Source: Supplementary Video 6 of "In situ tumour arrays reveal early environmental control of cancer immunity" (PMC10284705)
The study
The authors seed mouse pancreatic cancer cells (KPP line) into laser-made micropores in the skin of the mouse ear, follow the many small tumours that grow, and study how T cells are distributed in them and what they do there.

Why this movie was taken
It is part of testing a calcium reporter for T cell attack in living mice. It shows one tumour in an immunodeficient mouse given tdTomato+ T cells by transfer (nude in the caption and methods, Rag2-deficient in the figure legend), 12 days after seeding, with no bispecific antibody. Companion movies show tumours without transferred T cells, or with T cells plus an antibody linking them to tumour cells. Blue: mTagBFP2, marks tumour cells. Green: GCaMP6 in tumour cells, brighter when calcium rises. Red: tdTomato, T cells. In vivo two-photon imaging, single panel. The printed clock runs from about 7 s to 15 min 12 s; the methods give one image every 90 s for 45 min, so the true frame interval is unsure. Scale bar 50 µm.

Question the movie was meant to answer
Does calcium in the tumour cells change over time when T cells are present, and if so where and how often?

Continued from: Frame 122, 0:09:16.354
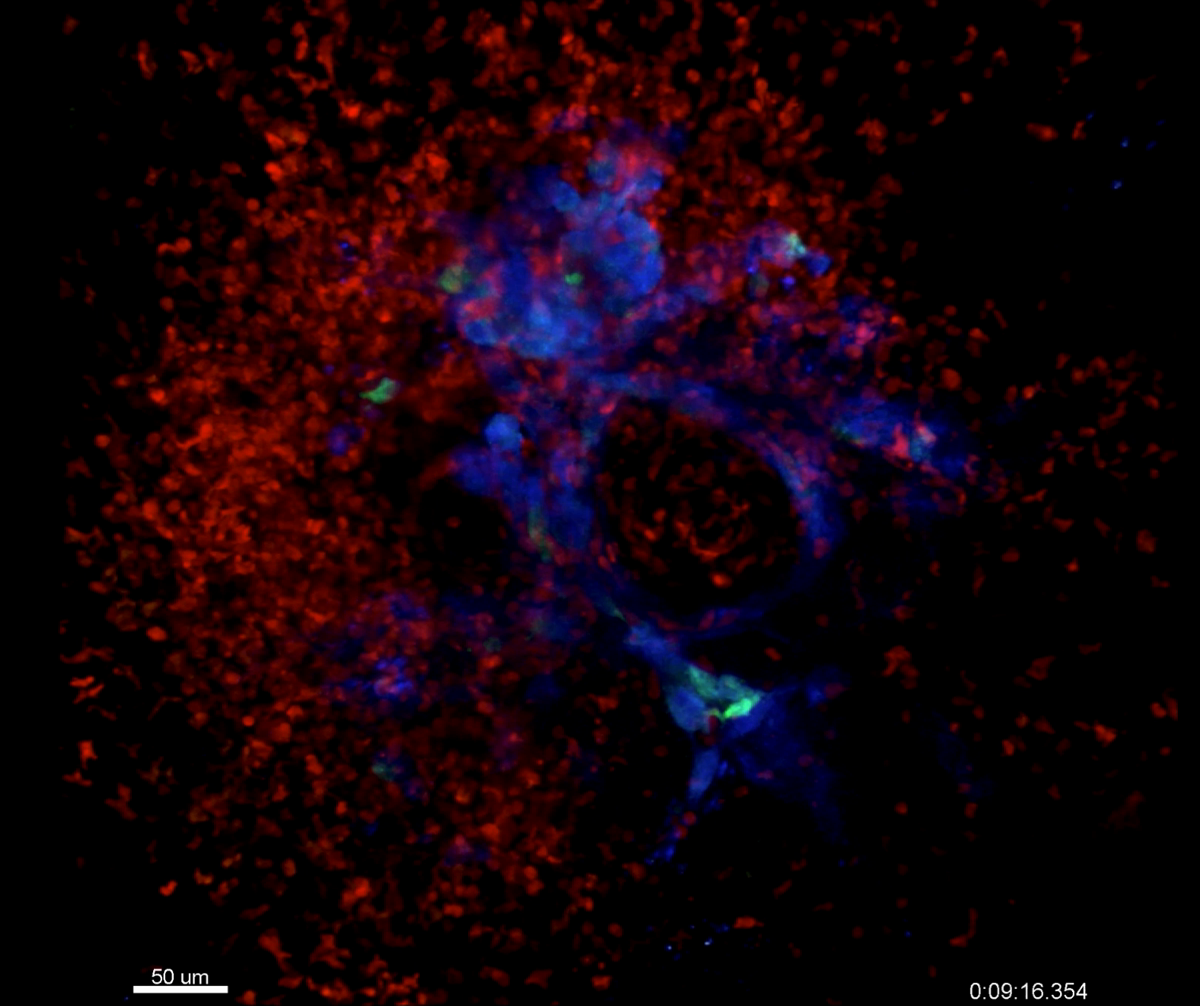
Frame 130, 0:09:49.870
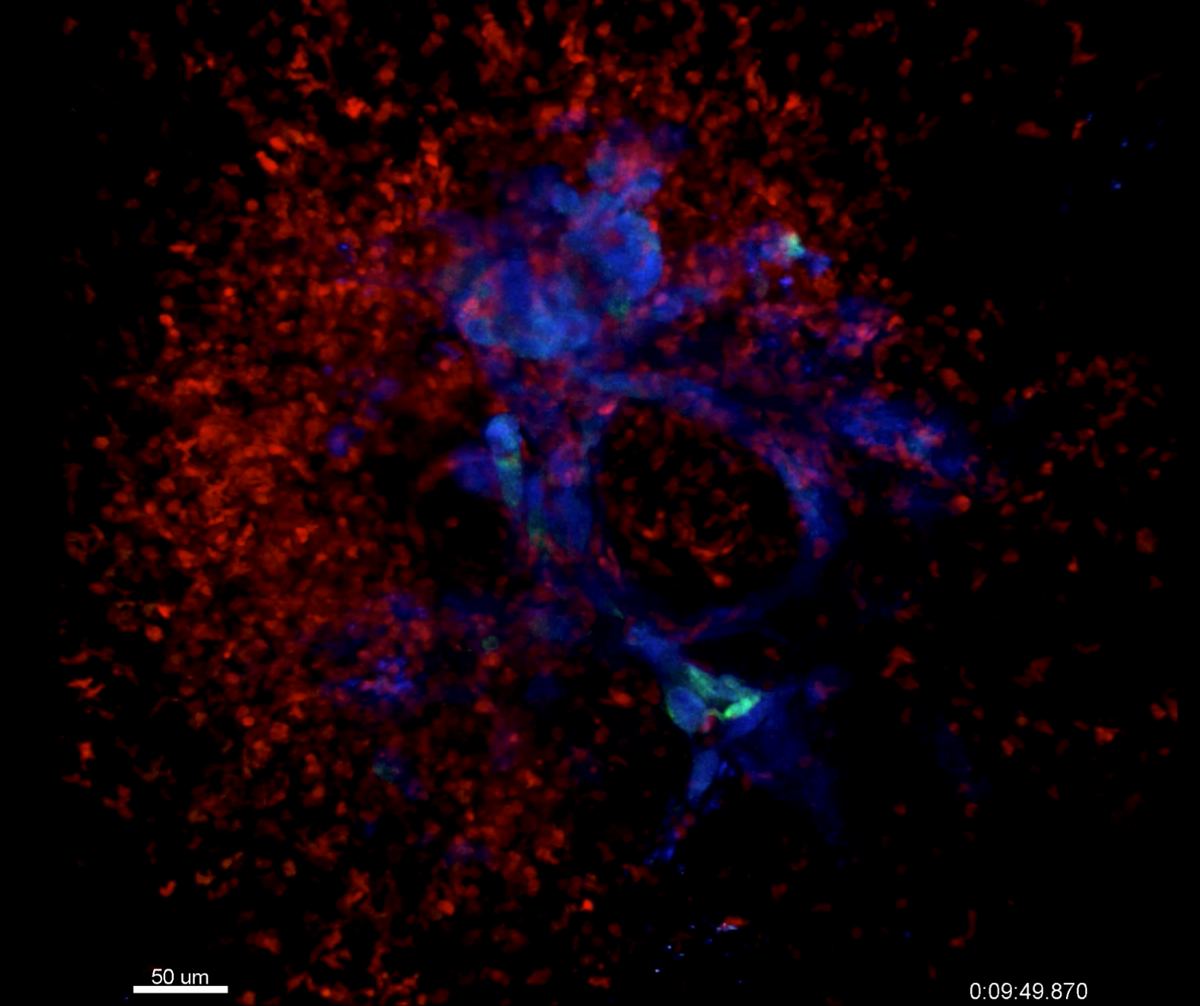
The three sites in and near the main nest return to low calcium together, while tumour cells between the nest and the ring raise theirs. The clump on the dense T cell flank and the spot inside the nest lose their GCaMP6, and the nest-edge cell fades to a trace, in one step that also rearranges T cells. mTagBFP2 stays at all three, so calcium clearance fits and loss of cells or focus does not.

The newly bright cell is elongated, about 15 µm in equivalent diameter, and lies just below a rounded, strongly mTagBFP2-positive cell that also brightens more modestly. GCaMP6 in the elongated cell goes from background to strong while its mTagBFP2 rises by less than a tenth, so this is mainly a calcium rise. Its spread over two touching cells could reflect a shared stimulus or calcium signal passing between them, but one image cannot show direction. Thin tdTomato signal lies against it, so T cell contact is possible but not shown.

The new pattern then holds for about 20 s, probably one sampled image. The cluster below the ring remains bright, and no tumour cell visibly breaks up.

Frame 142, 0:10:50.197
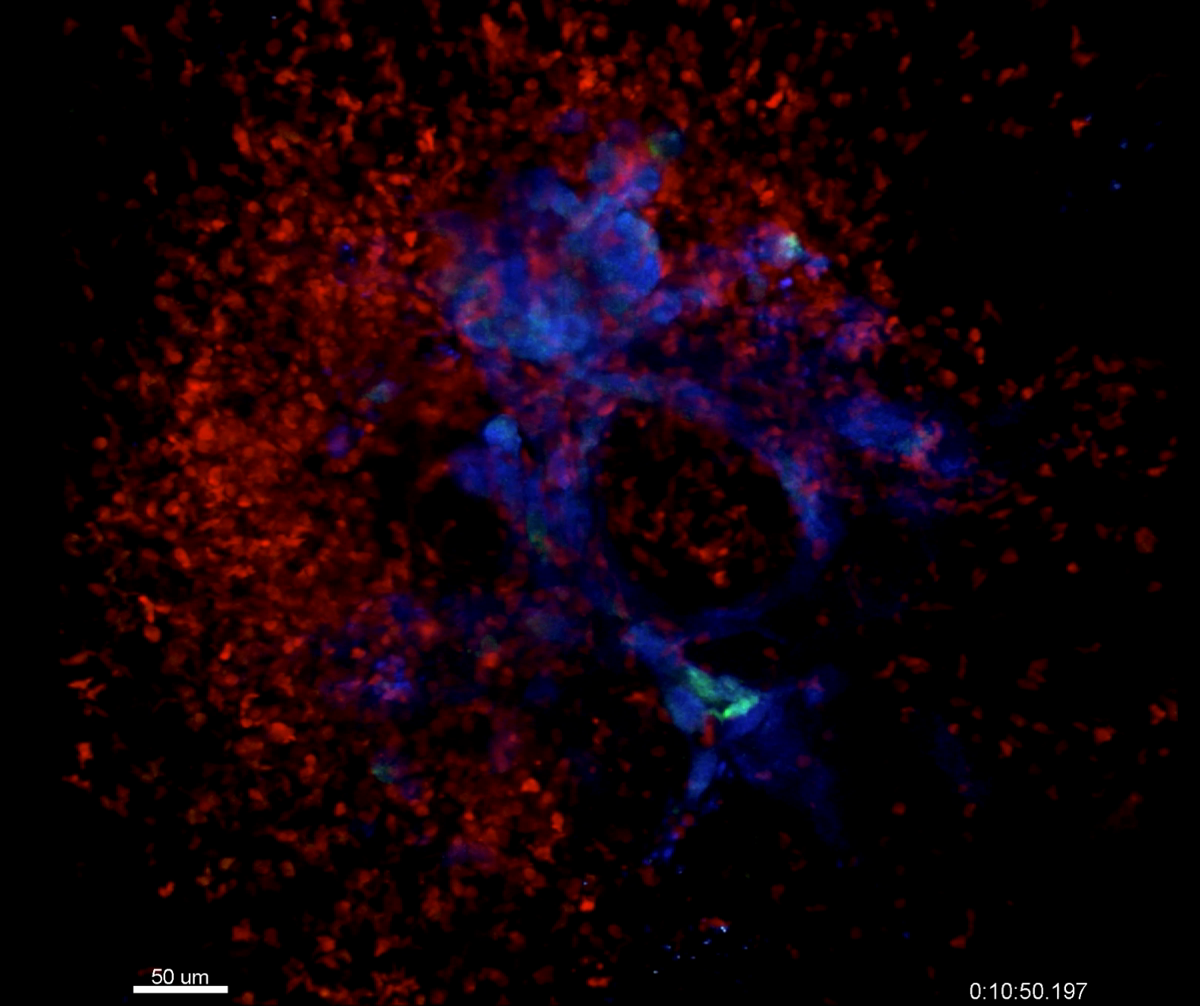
The active tumour clump on the dense T cell flank rises and then largely lowers its calcium again. In the first step the clump and the nest spot brighten as the elongated cell beside the ring and its rounded neighbour go dark in GCaMP6; mTagBFP2 of the elongated cell is unchanged, so its calcium fell and it did not leave the focal plane. The clump and spot hold for one true image, then fade together, the clump to a trace while its mTagBFP2 still outlines the cell.

At that fade a cell at the tip of the upper lobe gains GCaMP6 without any gain in mTagBFP2, so calcium probably rose there. Activity thus moves among separate cells from one image to the next rather than spreading from a source.

T cells rearrange in both steps and still surround the clump, so a sublethal hit remains possible, as does store release; the clump's alternation from image to image fits a recurrent cell-intrinsic release well but may be faster than the sampling shows. The cluster below the ring stays bright at about half its starting GCaMP6 signal, and no tumour cell visibly breaks up.

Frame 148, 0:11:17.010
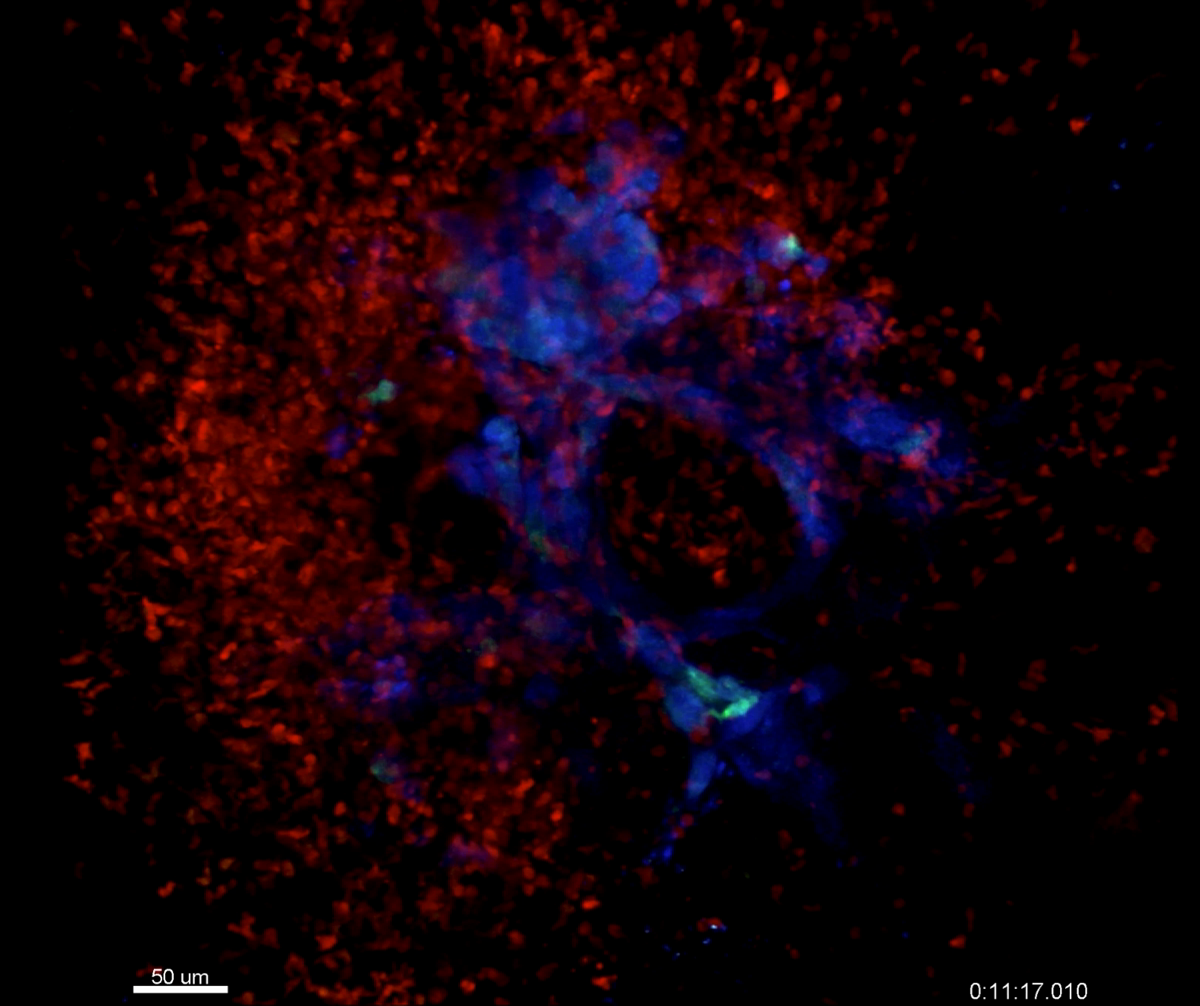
A tumour cell in the clump nearer the main nest, on the dense T cell flank, raises its calcium again while the cell at the tip of the upper lobe returns to low calcium. Both changes arrive in one late step after at least 20 s without change. At the clump, GCaMP6 climbs from a trace to a compact bright signal while local mTagBFP2 becomes no stronger, which favours a true calcium rise. The elongated cell beside the ring also regains weak GCaMP6.

The upper-lobe cell keeps dim mTagBFP2, so it has probably cleared its calcium rather than lysed; its rise filled only one true image. The two sites move in opposite directions, with mTagBFP2 steady at both, as separate local fluxes would.

T cells rearrange in the same step and still crowd the clump, leaving perforin-driven influx and store release both open. The GCaMP6-positive cell beyond the nest holds its signal, while the cluster below the ring keeps declining slowly without a visible jump in this step.

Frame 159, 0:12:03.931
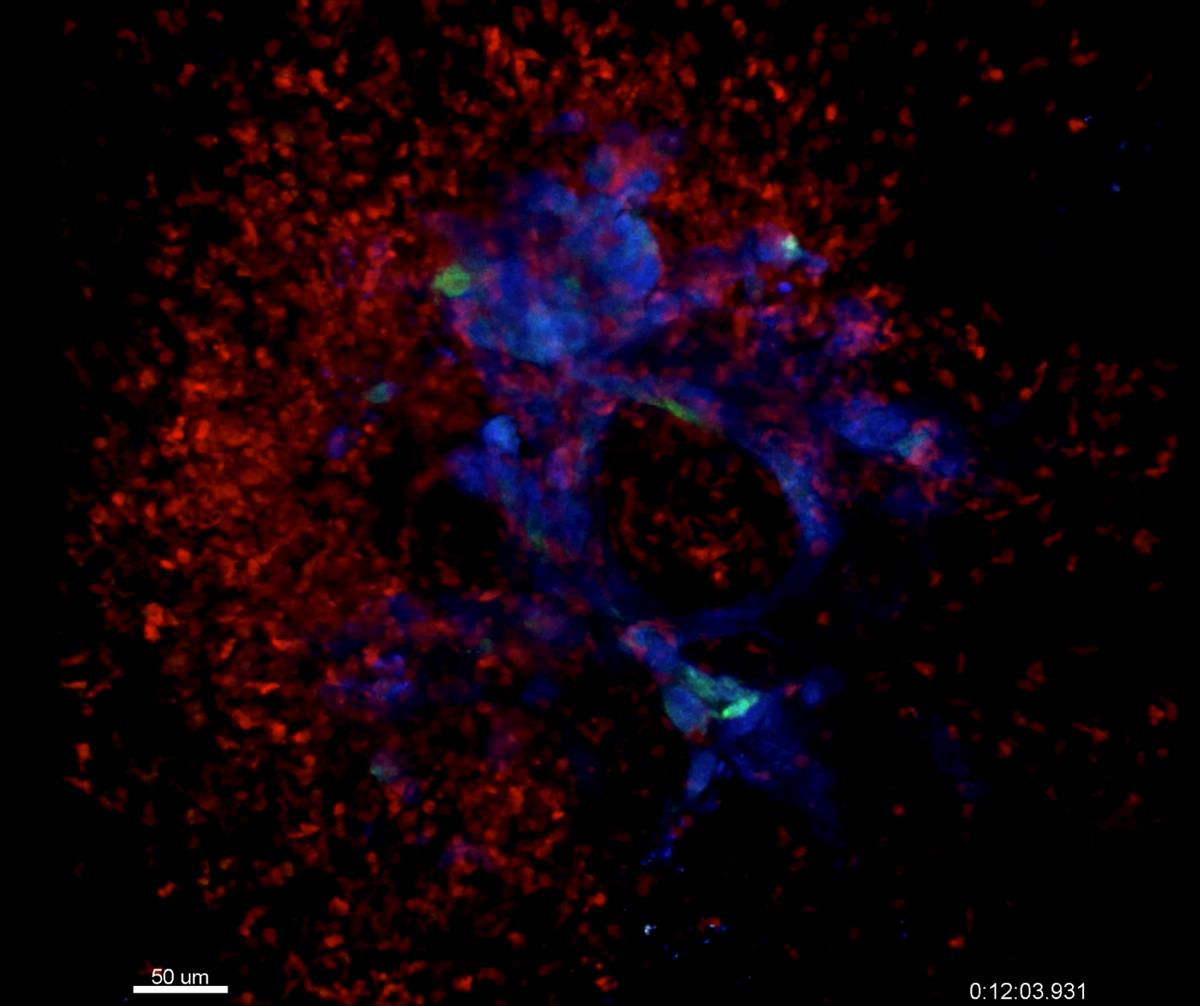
Two tumour cells now show high calcium: the rounded cell at the nest edge facing the dense T cell flank, much brighter than in its earlier brief rises, and a thin, elongated one in the upper wall of the ring, active for the first time. GCaMP6 rises strongly in both in a single step after at least 20 s without change, then stays up for the remaining 13 s or more. mTagBFP2 does not brighten at either site and keeps its pattern, so these are real calcium rises.

T cells border the nest-edge cell, making perforin-driven influx plausible. The two sites are about 140 µm apart, so one T cell could not have hit both; separate hits, independent store release or a shared signal would fit.

The clump nearer the main nest dims but keeps mTagBFP2, consistent with partial calcium clearance. T cells rearrange in the same step, leaving cause unordered. The cluster below the ring stays bright, now at less than half its starting signal.

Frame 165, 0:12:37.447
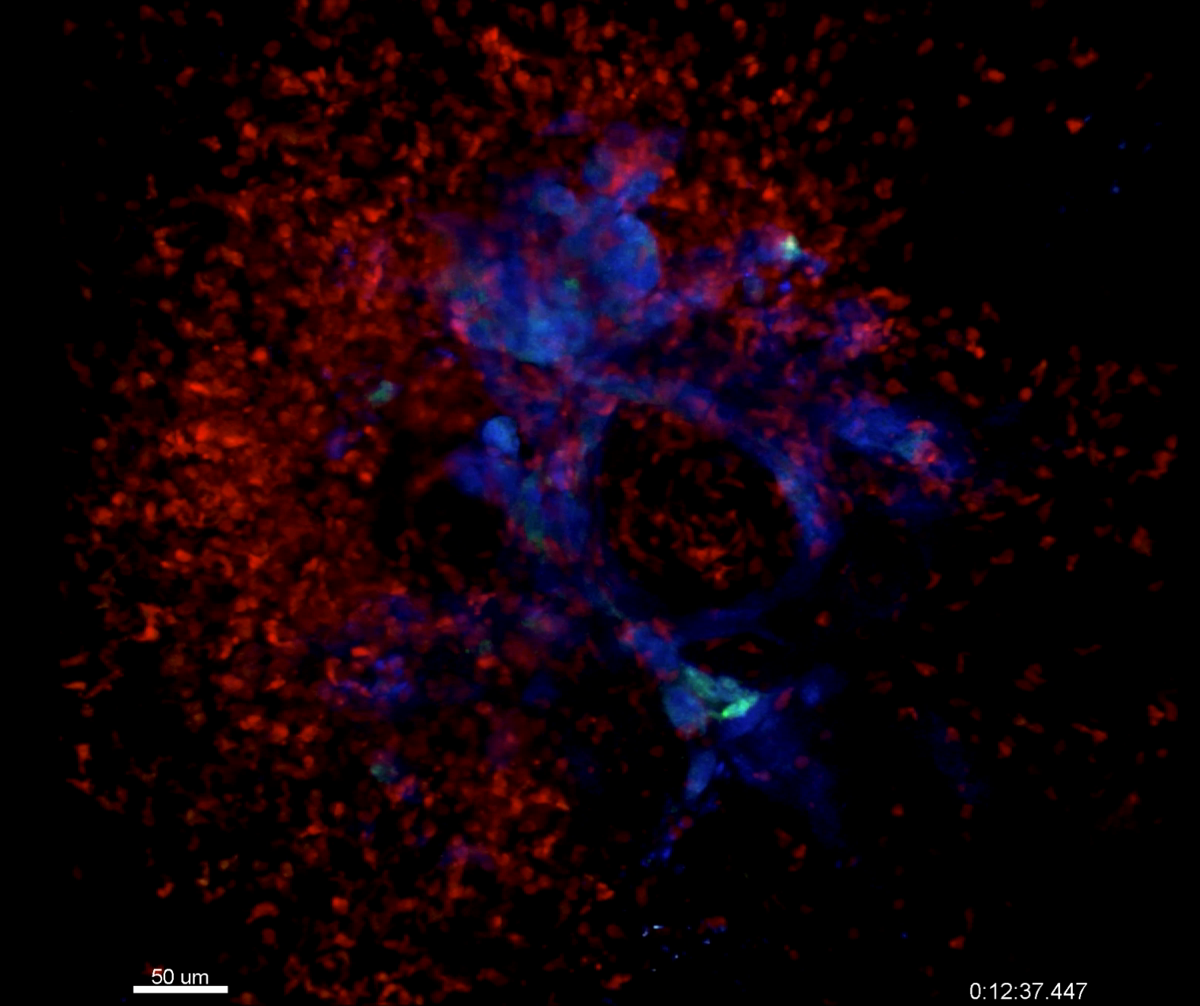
Calcium in the nest-edge cell and the ring-wall cell falls back to a low level, so both rises were brief. GCaMP6 disappears from the two sites in one late step, after an unchanged stretch since the last note. mTagBFP2 stays at the same level in the ring wall and the nest edge, which fits calcium clearance without lysis or loss of focus.

Each rise probably occupied one true image. In other work, perforin-dependent calcium events in melanoma cells had a median of 30 s (PMC8410835), and T cells attacking tumour cells in mouse liver caused calcium influx longer than 30 s (PMC7681101); either would fit, but so would store release. With sampling this sparse, two unrelated short events caught in the same image would also seem to end together, so the shared fall adds little evidence for a common signal.

The nest spot brightens in the same step. T cells rearrange but still border the nest edge. The flank clump keeps modest GCaMP6, and the cluster below the ring remains bright.

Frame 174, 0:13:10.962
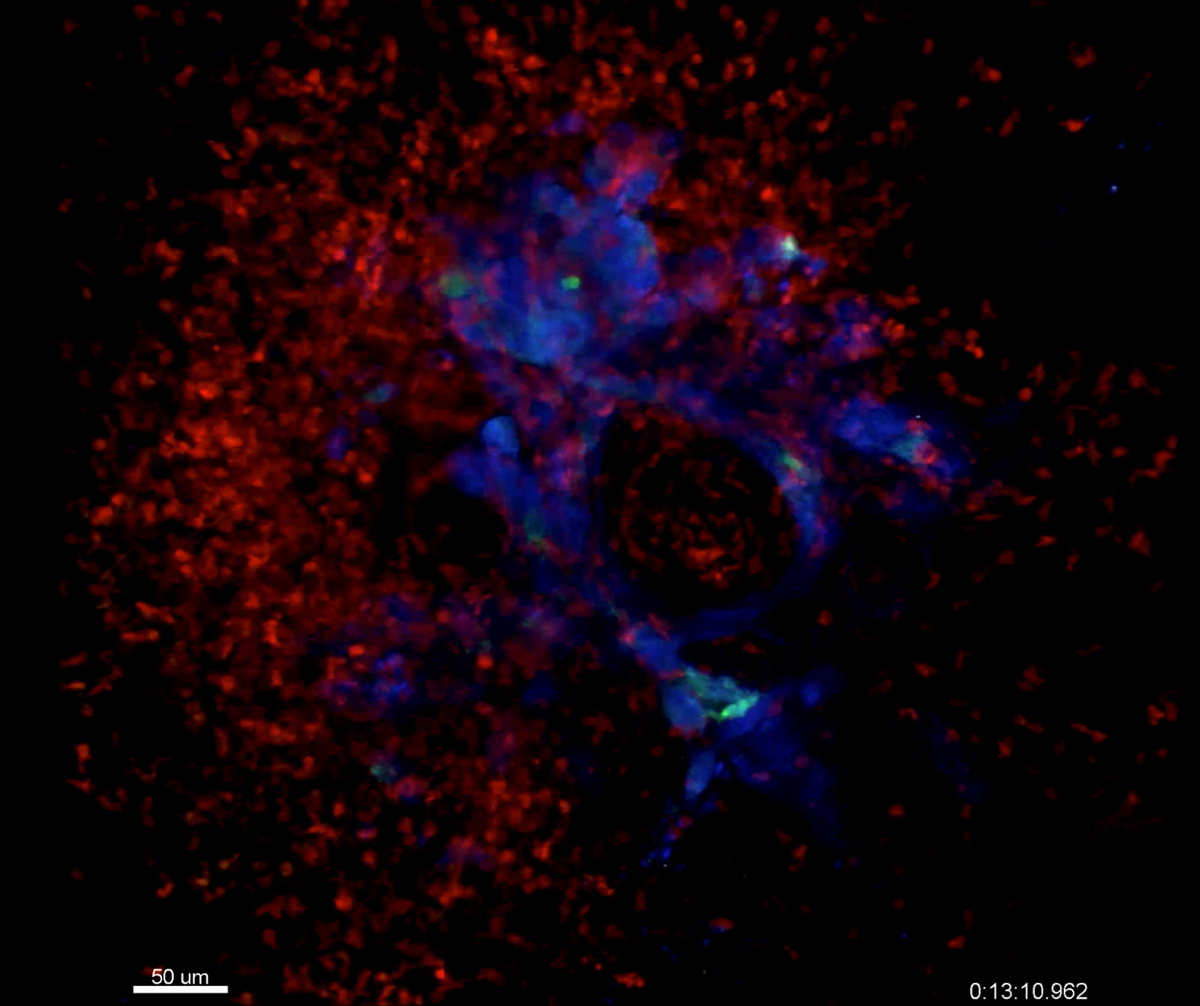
The nest-edge cell facing the dense T cell flank shows high calcium again, so a cell there probably survived the earlier rise and can still respond. GCaMP6 returns as a rounded, cell-sized signal in one step after at least 13 s without change, and the small spot inside the nest becomes the brightest it has been. A new site also lights up in the ring wall facing the outlying tumour group, where mTagBFP2 was already present and does not brighten to match, which favours a local calcium rise.

In the same step, the flank clump loses about half of its modest GCaMP6 but keeps mTagBFP2. It now moves opposite to the nest spot, so these sites are not rigidly coupled and probably follow their own timing, which argues against a signal that drives all of them together.

T cells rearrange in this step and lie beside both the nest edge and the ring-wall site, so perforin hits and spontaneous store release both remain open. The cluster below the ring stays bright.

